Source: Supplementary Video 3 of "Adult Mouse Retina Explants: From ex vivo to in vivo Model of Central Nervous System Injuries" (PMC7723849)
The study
The authors culture pieces of adult mouse retina on poly-L-lysine and laminin, let retinal ganglion cell axons grow out for about 2 weeks, and use them to study injury of single axons by laser.

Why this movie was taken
It shows one isolated axon given a "strong" (high-power) laser cut, as a companion to a movie of a standard cut. Cultures for laser work were PTEN-deleted, with or without Thy1-YFP; which one is used here is not stated, nor is the exact power. Single panel, transmitted light (DIC), no fluorescent marker. The arrow labelled "soma" points left, towards the cell body, so the distal side is on the right. Cuts were made roughly 100 µm or more from the growth cone. The printed clock, read as min:s, runs from 00:00 to 08:24, consistent with the stated 1 image every 2 s; some frames are repeats. The moment and position of the cut are not marked in the frames supplied. Scale bar 10 µm.

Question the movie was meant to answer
What happens to the axon on each side of the cut after a high-power laser injury, and when?

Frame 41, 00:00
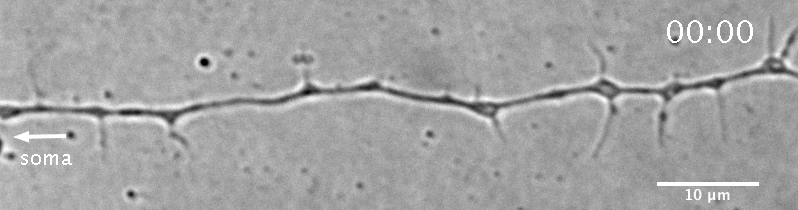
This is the regrown axon of an adult retinal ganglion cell, a cable of plasma membrane around microtubules, neurofilaments and a cortex of actin and spectrin. Motors carry organelles and membrane both ways along the microtubules, so the distal axon depends on supply from the soma. Integrins probably grip the laminin beneath it, and PTEN deletion in these cultures releases PI3K/mTOR growth signalling.

The axon is still intact: its shaft runs unbroken across about 78 µm, with no gap, retraction bulb or chain of beads. Small swellings, probably organelle-rich varicosities or adhesion points, interrupt the shaft. Thin side processes, likely actin filopodia, leave many of them, and the shaft bends toward several, as expected of a cable under tension held at anchor points. In the close-up, two such nodes flare into triangular or diamond shapes with paler centres, suggesting locally spread membrane, and their processes carry dark thickenings that could be cargo or small swellings.

The laser will test this continuity. In other severed axons, calcium floods in, calpains cut the cytoskeleton, and the ends retract and either reseal or degenerate. The question is whether the soma-connected and distal sides respond differently, and how soon.

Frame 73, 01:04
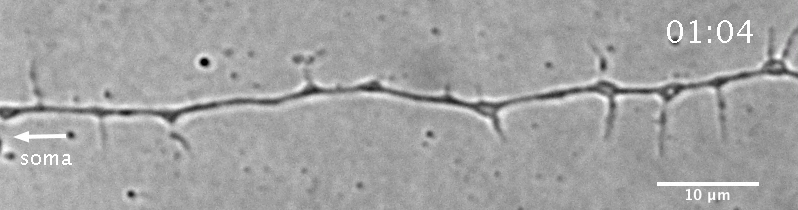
The axon is still intact after about a minute, and a dense body now travels through its distal part toward the soma. It comes in past the most distal node at 00:44, reaches the next node by 00:50, slips back about 1 µm at 00:54, then runs through the node after that and stops at the distal edge of the large diamond-shaped node at 01:04. That is about 16 µm in 20 s, or 0.8 µm/s with the reversal included. A saltatory run like this fits dynein pulling along microtubules with kinesin engaging briefly. In fluorescent recordings of intact axons from the same study, LysoTracker-labelled organelles run toward the soma while mitochondria stay put, so an endolysosome is the likelier cargo, although DIC cannot identify it.

The side processes also remodel, independently of one another. Below the diamond node, one long curved process shortens into a thicker, straighter stub, while the process on the next distal node ends slightly longer. On the node after that, a dark thickening appears at the base of the process by 00:22 and spreads 1 to 2 µm outward by 01:04. Actin assembly and retrograde flow probably drive the length changes. Active transport and exploration together indicate a healthy axon, against which later changes can be judged.

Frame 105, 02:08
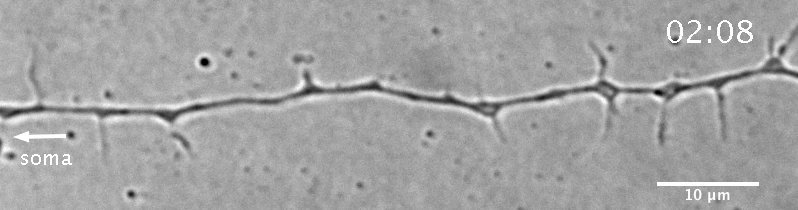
The axon is still uncut at 02:08, and its distal shaft now carries dense material in both directions. The body that stopped beside the diamond-shaped node stays there until about 01:16. From 01:22 a dense body leaves that node outward and covers 3 µm in 6 s, then merges with the next node by 01:34. Similar material appears beyond that node at 01:42 and stands between the two most distal nodes at 01:46. If this is one cargo, it moved away from the soma at about 0.5 µm/s, as expected of kinesin.

The clearest event is inbound. A compact body enters from beyond the last node at 01:56 and passes two nodes without a visible pause. By 02:08 it has covered 13 µm, or 1.1 µm/s, toward the soma, which suits dynein.

The side processes also keep exchanging material. The thickenings noted earlier leave the downward process by 01:26, while another, on the last node's slanted process, creeps toward the shaft, perhaps with actin retrograde flow. Near mid-shaft, an upward process thickens abruptly at 01:46, shortens, then thins again. With the main nodes still in place, this remains pre-injury behaviour.

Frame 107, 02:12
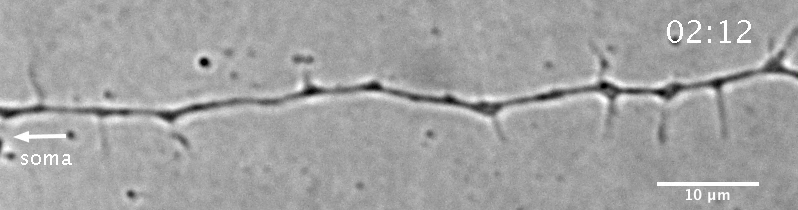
The axon keeps carrying the inbound dense body toward the soma. The body sits at the proximal edge of the node beyond the diamond-shaped one at 02:08, lies midway along the thin shaft between them at 02:10, and by 02:12 a dark spot has reached the diamond node. It covers about 5.4 µm in 4 s, or 1.3 µm/s, and continues the run that began beyond the last node at 01:56, so the whole track is about 18 µm in 16 s. That speed, direction and persistence fit dynein-driven transport along microtubules, perhaps of a late endosome, lysosome or autophagosome, though DIC cannot identify it. Passing several nodes in one run means their microtubule tracks are probably continuous.

Nodes darken along the whole axon at 02:12 while debris beside it blurs, so this is more likely a focus shift than swelling. The shaft remains continuous, without a visible cut.

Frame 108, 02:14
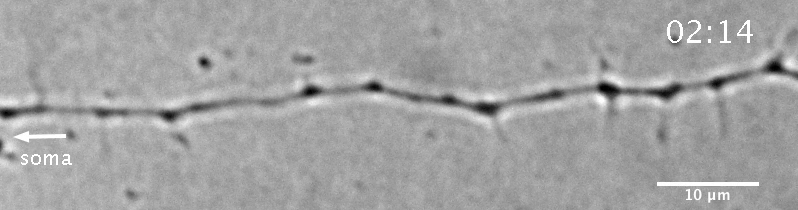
The axon shows no clear biological change over these 2 s and still looks uncut: the shaft is continuous, the nodes keep their positions, and neither side recoils or beads. The nodes look darker and the diamond-shaped node's pale centre is lost, but debris off the axon blurs at the same time. A further focus shift therefore explains this better than swelling, which would not alter debris.

For the same reason, the fading side processes have probably not collapsed. Their bases stay in place, and the thickening on the process below the next distal node remains at about the same distance from the shaft. The shaft just beyond that node looks paler, perhaps because a dense stretch of cytoplasm or cargo has moved on, but defocus could do the same, so it is not evidence of damage. The body that seemed to reach the diamond node can no longer be separated from it, so whether it paused there or continued toward the soma is unknown.

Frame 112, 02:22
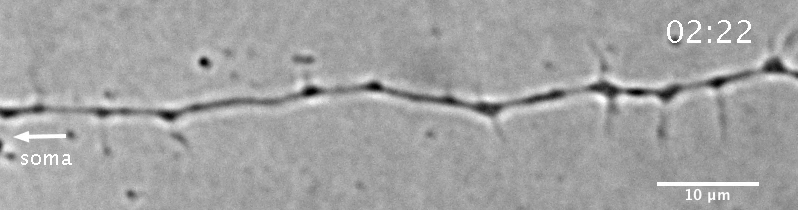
The axon is still uncut, and its distal shaft is redistributing dense material. Between the diamond-shaped node and the next distal node, the thin shaft darkens at 02:16. By 02:18 a spindle about 2 µm long has formed there, and it then holds its position through 02:22. This could be a mitochondrion that arrived and docked, since stationary mitochondria are common in axons, or a local pool of cytoplasm. Its origin is unclear: the diamond node loses density over the same seconds, but cargo could also have come from the distal node.

The diamond node extends a dense shoulder toward the soma, with a separate spot there at 02:20. Cargo may be leaving retrogradely, but by 02:22 the spot has merged back into the shoulder, so onward travel is not shown.

Side processes sharpen together with off-axon debris, supporting the earlier view that they had not collapsed. Refocusing may exaggerate the spindle's contrast, but one isolated thickening with no recoil is not injury-type beading.

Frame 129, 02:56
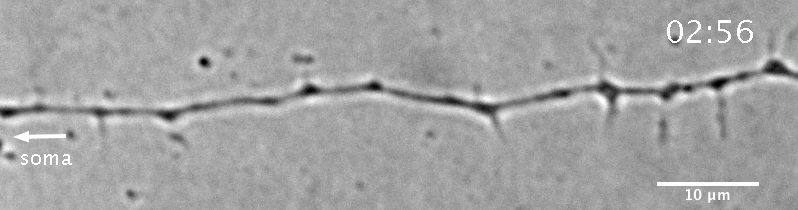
The axon is still uncut, and it moves material out of the diamond-shaped node in one direction and along its distal part in the other. On the soma side, the spot that had emerged and merged back now leaves: at 02:30 a dense body stands about 2 µm clear of the node, and by 02:32 it has reached a thicker stretch of shaft, where it appears to pause through 02:56. This is the soma-ward departure that the earlier shoulder only suggested.

Distally, transport is slow and outward. The spindle noted at 02:22 is gone by 02:34, so it was passing cargo or cytoplasm rather than a stably docked mitochondrion. Dense spots emerge beyond the next node at 02:50 and 02:56. They could be the same material, averaging roughly 0.15 µm/s, but it cannot be followed inside the node. One node farther on, a separate body condenses in the shaft by 02:40 and then stays put.

That node's downward process carries a thickening shaftward by about 1 µm between 02:28 and 02:50, a pace that fits actin retrograde flow better than motor transport. The diamond node rounds into a triangle with a thick downward stub, probably as its membrane and actin rearrange. These beads are local and mobile, without recoil or a gap, so they do not indicate injury.

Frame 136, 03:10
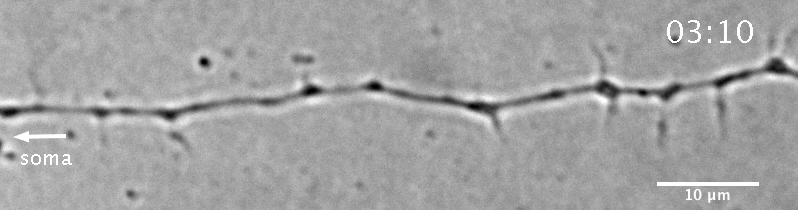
The axon is still uncut, and it now sends two dense bodies toward the soma. The body paused proximal to the diamond-shaped node starts at 03:00 and runs 10 µm in 10 s, a steady 1 µm/s. It has passed into the triangular node proximal to the diamond one by 03:08 and is emerging on its soma side at 03:10. A long, even run of this kind fits a dynein-driven endolysosome or autophagosome, though its identity is a guess.

The second body starts on the distal side of the node beyond the diamond-shaped one. It barely moves until 03:00, enters the node by 03:04, emerges by 03:08 and is about 2 µm past it at 03:10: roughly 4 µm in 10 s, or 0.4 µm/s, unevenly. The earlier outward creep was therefore not sustained, at least for this body, which may have been contested by kinesin before dynein took over.

Passage through both nodes suggests that their microtubule tracks remain usable. The diamond node regains a paler centre while its downward stub thins, so its membrane and cytoplasm are still rearranging. With nodes anchored and no recoil, transport looks uninjured.

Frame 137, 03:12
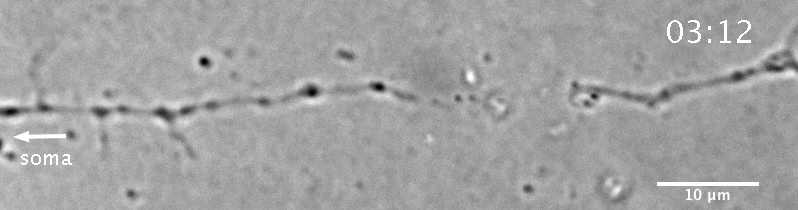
The laser has now severed the axon: between 03:10 and 03:12 about 15 µm of shaft is destroyed, including the triangular node proximal to the diamond one. Only granules and a vesicle-like remnant lie in the gap. Such wide loss within 2 s, with loose debris displaced by about 4 µm, points to plasma formation and a cavitation bubble rather than calpain digestion, which is slower. Motor transport can no longer cross.

The soma-connected stump tapers to a thin tip just beyond an anchored node and keeps its nodes, but it is not spared. Its shaft thins between dense beads along the whole visible 40 µm, while debris beside it keeps the same focus, so the beading is real. One upward process, about 11 µm behind the tip, disappears. Beading this fast cannot come from stalled transport; a pressure pulse, a jump in membrane tension or loss of axoplasm is likelier. In other CNS axons mechanical stress induces varicosities rapidly (PMC7886671), and they can form independently of axonal calcium (PMC9494812).

The distal part loses the side processes of its first nodes, although the last node keeps a slanted one, and the nearest surviving bend sits about 1 µm closer to the soma, so anchors probably tore free. Its cut end is a hooked membrane loop holding two dense granules, perhaps the wrecked diamond node. Calcium is probably entering both ends.

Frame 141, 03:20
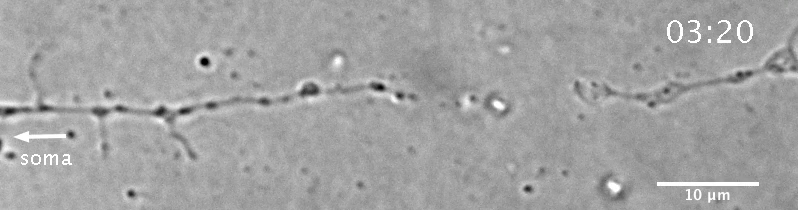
The distal axon is losing its internal order next to the cut, while the soma-connected stump holds its new, beaded shape. Over these 8 s the distal end's hooked loop closes into a pale, thin-walled sac in which a dense granule moves about. The next bend, about 8 µm farther from the cut, opens into a granular spindle 3 to 4 µm long. Calcium and water entering through the torn membrane, with microtubules and neurofilaments coming apart, would explain this local swelling. Refocusing at 03:20 exaggerates the outlines, but the loop begins changing by 03:14.

Neither end retracts by more than about 0.5 µm, so the gap reflects the blast, not recoil. The soma-side tip stays a short two-part taper; the extra bead beside it at 03:20 is probably a loose granule drifting past rather than axon breaking down. Farther back, the side processes sharpen with the refocusing, yet the shaft between beads stays thin. The beading of 03:12 therefore persists in sharp focus and is a change in the axon: probably cytoplasm gathered into beads, or partly lost, where the cytoskeleton failed to hold an even tube. Resealing cannot be judged in DIC.

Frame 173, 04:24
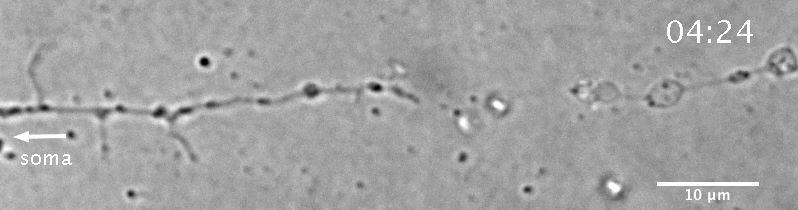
The distal axon is coming apart into membrane-bound swellings, while the soma-connected stump stays beaded but does not worsen. Within about 20 s the spindle noted at 03:20 rounds into an oval roughly 3.5 µm long with granules inside. By 03:44 the hooked cut end has resolved into a granule cluster and a smooth, pale sphere, which grows from about 1.4 µm at 03:52 to 2 µm wide by 04:24. The last visible node, some 20 µm from the cut end, also rounds up as its slanted process fades, and thin strands join these swellings. This pearling fits membrane pulled round by surface tension once the spectrin and microtubule scaffold fails, through the blast itself or calcium-activated calpains, whose cut spectrin is detectable within 5 min in crushed optic nerve (PMC5109185). Growth of the sphere suggests water entry. It is too early for classical Wallerian fragmentation, which usually takes hours to days.

The soma-side tip does not move measurably. Its nodes and remaining side processes persist, and from about 04:00 a short, faint process appears below the shaft just behind the last node. Persistent beading argues for lasting damage to the scaffold far from the cut, although the still tip is consistent with successful resealing, which DIC cannot show.

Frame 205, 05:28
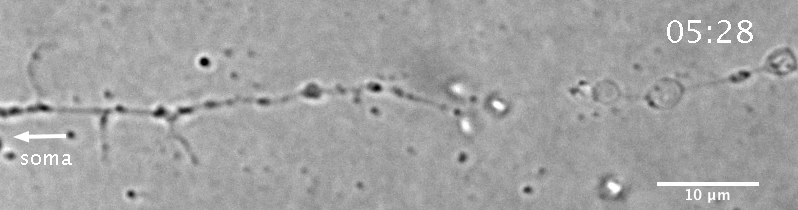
The soma-connected stump now has a thin, restless thread at its tip, beginning little more than a minute and a half after the cut. The thread first shows at about 04:46, then its visible length rises and falls: longer at 04:56, short at 05:02, curved upward at 05:18, straight onto the first granule in the gap at 05:28. The tip behind it stays put, so there is no steady advance. Changes of this size within a few seconds, without net growth, fit a flexible membrane strand or filopodium moving in and out of the focal plane better than axon elongation.

A second process lengthens below the shaft just behind the last anchored node, reaching 1.5 to 2 µm by 04:50 and becoming denser toward its end. Farther toward the soma, about 31 µm behind the tip, dense material shifts from a node into its downward process. These changes suggest that the stump is still redistributing cytoplasm and membrane, which would favour a sealed end, but DIC cannot show one.

The distal axon shows no comparable outgrowth. Its swellings keep enlarging: the pale sphere widens from about 2.0 to 2.4 µm and the granular oval rounds toward 3 µm, becoming paler, as expected of continued water entry. Granules jitter at the cut end, where the cytoskeleton no longer holds them, with no clear further fragmentation.

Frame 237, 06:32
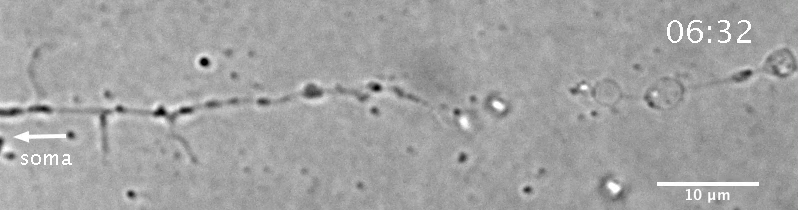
The soma-connected stump keeps a mobile, flexible tip but gains no stable length. The strand that met the nearest granule has already let go and swung upward by 05:30, 2 s later; it curls at 06:00, shortens to a straight taper at 06:10, and at 06:32 a very faint thread bends past the granule. The tip sweeps 3 to 4 µm sideways, sometimes within 2 s, while its base stays fixed. Swings that fast and undirected look more like a loose membrane tether stirred by thermal motion or fluid than like actin-driven probing, though a filopodium cannot be excluded.

Just behind the last anchored node, the process below the shaft grows shorter and denser, with a dark knob at its end by 06:18. From 06:20 it swings distally about its base and by 06:32 points along the shaft toward the node. Cargo or membrane gathering in it would explain the knob. The rest of the stump neither retracts nor beads further.

The distal axon keeps its rounded swellings, and the pale sphere widens to about 2.7 µm. Granules shift inside the largest swelling, suggesting loosened cytoplasm rather than organised transport. It shows no new fragmentation.

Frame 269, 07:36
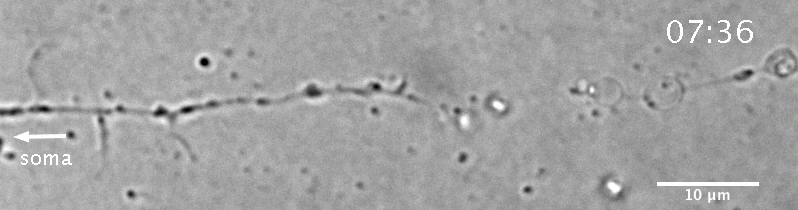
The soma-connected stump begins to thicken again, starting about three and a half minutes after the cut. From about 06:40 a denser stretch of shaft spreads distally from a bead roughly 36 µm behind the tip, its edge advancing some 3.5 µm/min and crossing more than half of a thin 5 µm segment by 07:36. A second, slower edge moves the same way from a bead 22 µm behind the tip. These orderly advances away from the soma are unlike the random tip movements and suggest recovery, perhaps axoplasm refilling the shaft or cytoskeleton reassembling; which one, DIC cannot tell.

The process behind the last node folds down and lies along the shaft by about 06:38, so it was neither a lost nor a growing retraction bulb. Just distal to that node the shaft rounds up at 07:12, and by 07:24 a dark projection stands there, 1.5 to 2 µm long at 07:36. It could be an actin-driven filopodium or another lifted membrane fold. The original tip keeps sweeping without net advance: curved past the bright granule at 06:42, straight by 06:54, then shorter and paler.

The distal axon remains a chain of connected swellings that still enlarge, the largest to about 3.3 µm. Granules rearrange inside them, probably passively, but none bursts or separates.

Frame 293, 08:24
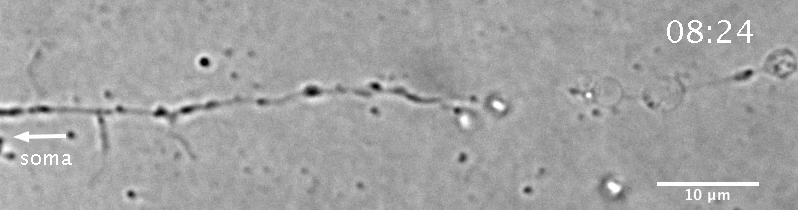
The soma-connected stump folds its second process down onto its original tip, ending with a thicker point. The process lengthens to roughly 3.5 µm, standing obliquely at 07:44, swinging distally and back between 07:50 and 07:54, and joining the tip by 08:00. The taper beyond the last node then stays darker and thicker, reaching about 1 µm farther than it did before 04:30. The thin thread seen past the nearest granule at 08:24 comes and goes, and earlier threads reached as far at 06:42, so it is not a lasting gain. As with the process behind the node, a flexible strand swings round and settles against the shaft; passive adhesion explains this at least as well as merging actin protrusions.

Farther back, the denser stretch of shaft completes its advance to the next node at about 08:00. The thin segment it crossed regains part of its density but remains thinner than before the cut, so recovery is partial.

The distal axon stays pearled and connected. Its swellings are larger and paler than at 04:24, the sphere close to 2.9 µm and the largest about 3.5 µm, while granules shift inside without organised transport. About 5 min after the cut, the soma side is stable and probably resealed, without a growth cone; the distal side is disorganised and still swelling but not yet fragmented.

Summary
This retinal ganglion cell axon is a membrane cable held at anchored nodes and supplied from the soma along microtubules. Until 03:10 it was intact: side processes remodelled, and dense bodies made repeated runs of 10 to 18 µm toward the soma at about 1 µm/s (00:44, 01:56, 03:00), with slower outward movements between. This suits motor-driven organelles; in the same study's fluorescent movies, acidic organelles run soma-ward while mitochondria stay put, though DIC cannot identify cargo here.

Between 03:10 and 03:12 the laser destroyed about 15 µm of shaft. Loss this abrupt, with debris displaced, fits plasma and cavitation damage. The distal axon lost most side processes at once, opened into granular swellings by 03:20 and was a chain of rounded swellings joined by thin strands by 04:24; these kept enlarging to the end. Disruption of the spectrin and microtubule scaffold, with calcium and water entry, is the probable cause. The soma-connected stump beaded along its whole visible 40 µm within the same 2 s, but kept its anchors and did not retract. Its tip carried a restless thread from about 04:46, and from about 06:40 parts of its shaft thickened again. It formed no growth cone.

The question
The movie answers this partly. The cut is clear, falling within one 2 s interval (03:10 to 03:12). Distal disorganisation is also clear: it begins within seconds (03:14 to 03:20), is established by 04:24 and continues as slow swelling through 08:24, without breaking into separate pieces. The soma side stays in place (03:12 to 08:24), beaded from 03:12, with a mobile tip from 04:46, about 1 µm of stable gain and partial re-thickening from 06:40.

Resealing and calcium entry are not shown, since DIC cannot report them. No dense body runs along the stump after the cut, which suggests halted transport but does not prove it. Whether the stump regenerates or the distal axon degenerates fully lies beyond the five minutes recorded.

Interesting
First, the distal side pearls within about a minute while the soma side does not form large swellings. The companion standard cut shows a similar difference at first: its distal end swells into a granular sac within seconds, and its stump forms a modest swelling only later. This could reflect lost adhesion, greater local damage or weaker calcium recovery. I am confident of the asymmetry but not its cause. Calcium imaging, calpain inhibition, calcium-free medium and cuts between differently anchored nodes would separate these.

Second, the stump beads at once and far from the cut, at unchanged focus, whereas the stump in the standard cut stays smooth. Shaft-wide beading may therefore mark the stronger pulse, acting mechanically rather than through transport failure. Confidence is high for the beading and low for the comparison, with one axon each. Graded laser power with a cytoplasmic fluorophore and a microtubule label would test it.

Third, a denser stretch of stump spreads distally at some 3.5 µm/min from 06:40 and reaches the next node by about 08:00. This could be axoplasm refilling or cytoskeleton reassembling; confidence in the movement is good, in its nature low. Microtubule-tip or tubulin imaging would help. By contrast, the thread at the tip and the projections that rise and fold onto the shaft could be loose membrane, which live actin imaging and a membrane-impermeant dye added after the cut could settle.

